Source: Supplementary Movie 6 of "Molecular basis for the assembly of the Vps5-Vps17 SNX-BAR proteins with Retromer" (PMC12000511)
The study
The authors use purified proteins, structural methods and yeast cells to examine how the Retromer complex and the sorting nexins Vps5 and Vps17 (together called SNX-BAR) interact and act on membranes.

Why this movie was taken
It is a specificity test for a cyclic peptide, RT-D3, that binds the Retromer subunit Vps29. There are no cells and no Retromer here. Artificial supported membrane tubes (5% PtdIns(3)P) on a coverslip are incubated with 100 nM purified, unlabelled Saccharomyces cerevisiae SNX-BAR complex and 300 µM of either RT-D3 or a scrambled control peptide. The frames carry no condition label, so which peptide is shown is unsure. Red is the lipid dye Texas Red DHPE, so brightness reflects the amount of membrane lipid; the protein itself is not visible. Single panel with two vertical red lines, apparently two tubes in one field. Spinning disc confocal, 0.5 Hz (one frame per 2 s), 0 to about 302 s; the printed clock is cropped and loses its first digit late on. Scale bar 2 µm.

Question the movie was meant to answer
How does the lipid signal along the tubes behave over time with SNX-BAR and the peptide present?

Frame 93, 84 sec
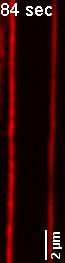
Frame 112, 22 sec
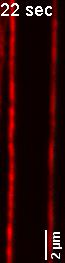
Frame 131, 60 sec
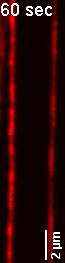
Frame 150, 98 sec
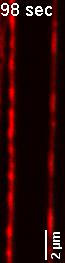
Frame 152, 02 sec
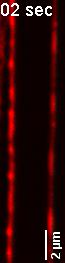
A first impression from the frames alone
Three constrictions opening at different times converge on one lipid level, then spread with little further deepening. Seen: dim stretches starting at about 155-160 s, 188 s and 205 s each fall to about 55% of the starting lipid signal, then mostly lengthen (to roughly 2-2.6 µm) while the membrane between them brightens. Inference: a shared floor with moving boundaries suggests an agent with one preferred tube width, as expected of a polymerising SNX-BAR scaffold without Retromer. Ordinary pearling should keep deepening and has no reason to give a common floor. The protein is unseen, so the agent is inferred.

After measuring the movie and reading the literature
Squeezed tube stretches reach similar, not identical, widths
On one artificial membrane tube, three long pinched stretches each stop thinning at a roughly similar level and then lengthen, as expected for a growing protein coat, but a fourth stretch and most stretches on the neighbouring tube were still thinning when the movie ended.

What cannot be tested comes first. The protein is unlabelled here, there is no protein-free tube and no radius calibration, so neither the agent nor the width is measured. The only available test of a shared width, the neighbouring tube in the same field, came out against it: 7 of 8 of its gaps were still deepening at the end, at 0.62-0.77 of their own level and at a higher absolute signal. Its intensity jumps early in the movie make it a poor witness, but it gives no support.

What is seen is narrower. On the steadier tube, 3 of 3 long gaps are flat within error over the last minute, while a small fourth one is still falling. The three lengthen from 1.0-1.4 to 1.7-2.7 µm as the bulges between them brighten to 1.2-1.7 times their start. Mean lipid falls only 9-14%, so membrane is mainly displaced. The levels are similar, not equal: 0.54, 0.60 and 0.55 in the oldest parts and 0.63-0.64 in parts covered later. Starting times are staggered, but their order changes with the threshold, and the middle site dipped and recovered before its lasting fall.

Compression leaves 16-row blocks, which snap some edges and coincide with one of the level steps. No block is frozen, and a simulated compressed tube still distinguished a floor from steady deepening, so the plateau is credible while small differences are not.

A spreading SNX-BAR coat remains the best explanation, about 80%. With Retromer present, the paper's Movie 4 file shows dim lipid where labelled protein gathers, with 6 of 7 gaps no longer deepening, though their floors differ, 0.43-0.61. One preferred width gets about 35%. Pearling is unlikely but not excluded, because necks can also stop thinning.

The source already states that 100 nM SNX-BAR alone constricts tubes and that RT-D3 does not prevent it. Fig. 6F shows this field as the +RT-D3 row, and Supplementary Fig. 13D shows a comparable kymograph. The nearest paper opened, PMC13043683, calibrates SNX-BAR/Retromer coats at 19 nm and describes SNX-BAR-only coats. What is left is a modest measurement of Retromer-free gaps on one tube.

One-sided lengthening, 3 of 3 long gaps, is only a lead: 2 of 7 gaps in the Movie 4 file grow more the other way.

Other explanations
1) Coat with variable packing or gradual compaction, so no single floor (about 45%, a refinement of the coat explanation). FOR: old cores deeper than newly covered parts, left gaps still deepening. AGAINST: the step in the lower gap lies on a codec border. 2) Pearling or tension instability without a coat (about 10%). FOR: lipid redistribution; protein unseen; still-deepening gaps on the left; the middle site's dip and recovery. AGAINST: long flat-floored segments that lengthen, staggered starts. Necks could also stop at a finite width, so the plateau does not exclude it, and no protein-free tube exists. 3) Codec plateau as the whole cause (under 5%). FOR: block-bordered edges. AGAINST: no frozen blocks, simulated deepening recovered. 4) Bleaching or defocus (under 5%). FOR: an early slow fall to about 0.9 before gaps form. AGAINST: neighbouring bulges brighten simultaneously, width steady.

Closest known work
Nearest opened: PMC13043683 (passages). Same assay; calibrated lipid signal gives 19±2.6 nm for SNX-BAR/Retromer coats, rising only a little with starting radius; it states that SNX-BARs alone can scaffold a tubule at high concentration and reports SNX-BAR-only coats without Retromer. Left as new: late levels and growth of Retromer-free gaps over time, on one tube. PMC10352136 (passages): human SNX1-SNX5 without Retromer makes 28±2 nm tubes, by cryo-EM and not live. PMC12000511: the source, opened. Gopaldass et al. 2023 (EMBO J 42, e112287), cited for SNX-BAR-alone constriction, could not be opened and may already contain this.

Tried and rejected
Frozen codec blocks: none. JPEG simulation erasing depth differences or deepening: it did not. Background or width drift on the right tube: flat. One absolute rather than fractional floor: 343, 409, 365 for old cores and 408, 375, 394 for late parts, no tighter. Extending the plateau to the left tube: failed, 1 of 8. One-sided growth as a general rule: failed in the Movie 4 file, 5 of 7 downward. Gopaldass 2023 under a guessed id: not available.

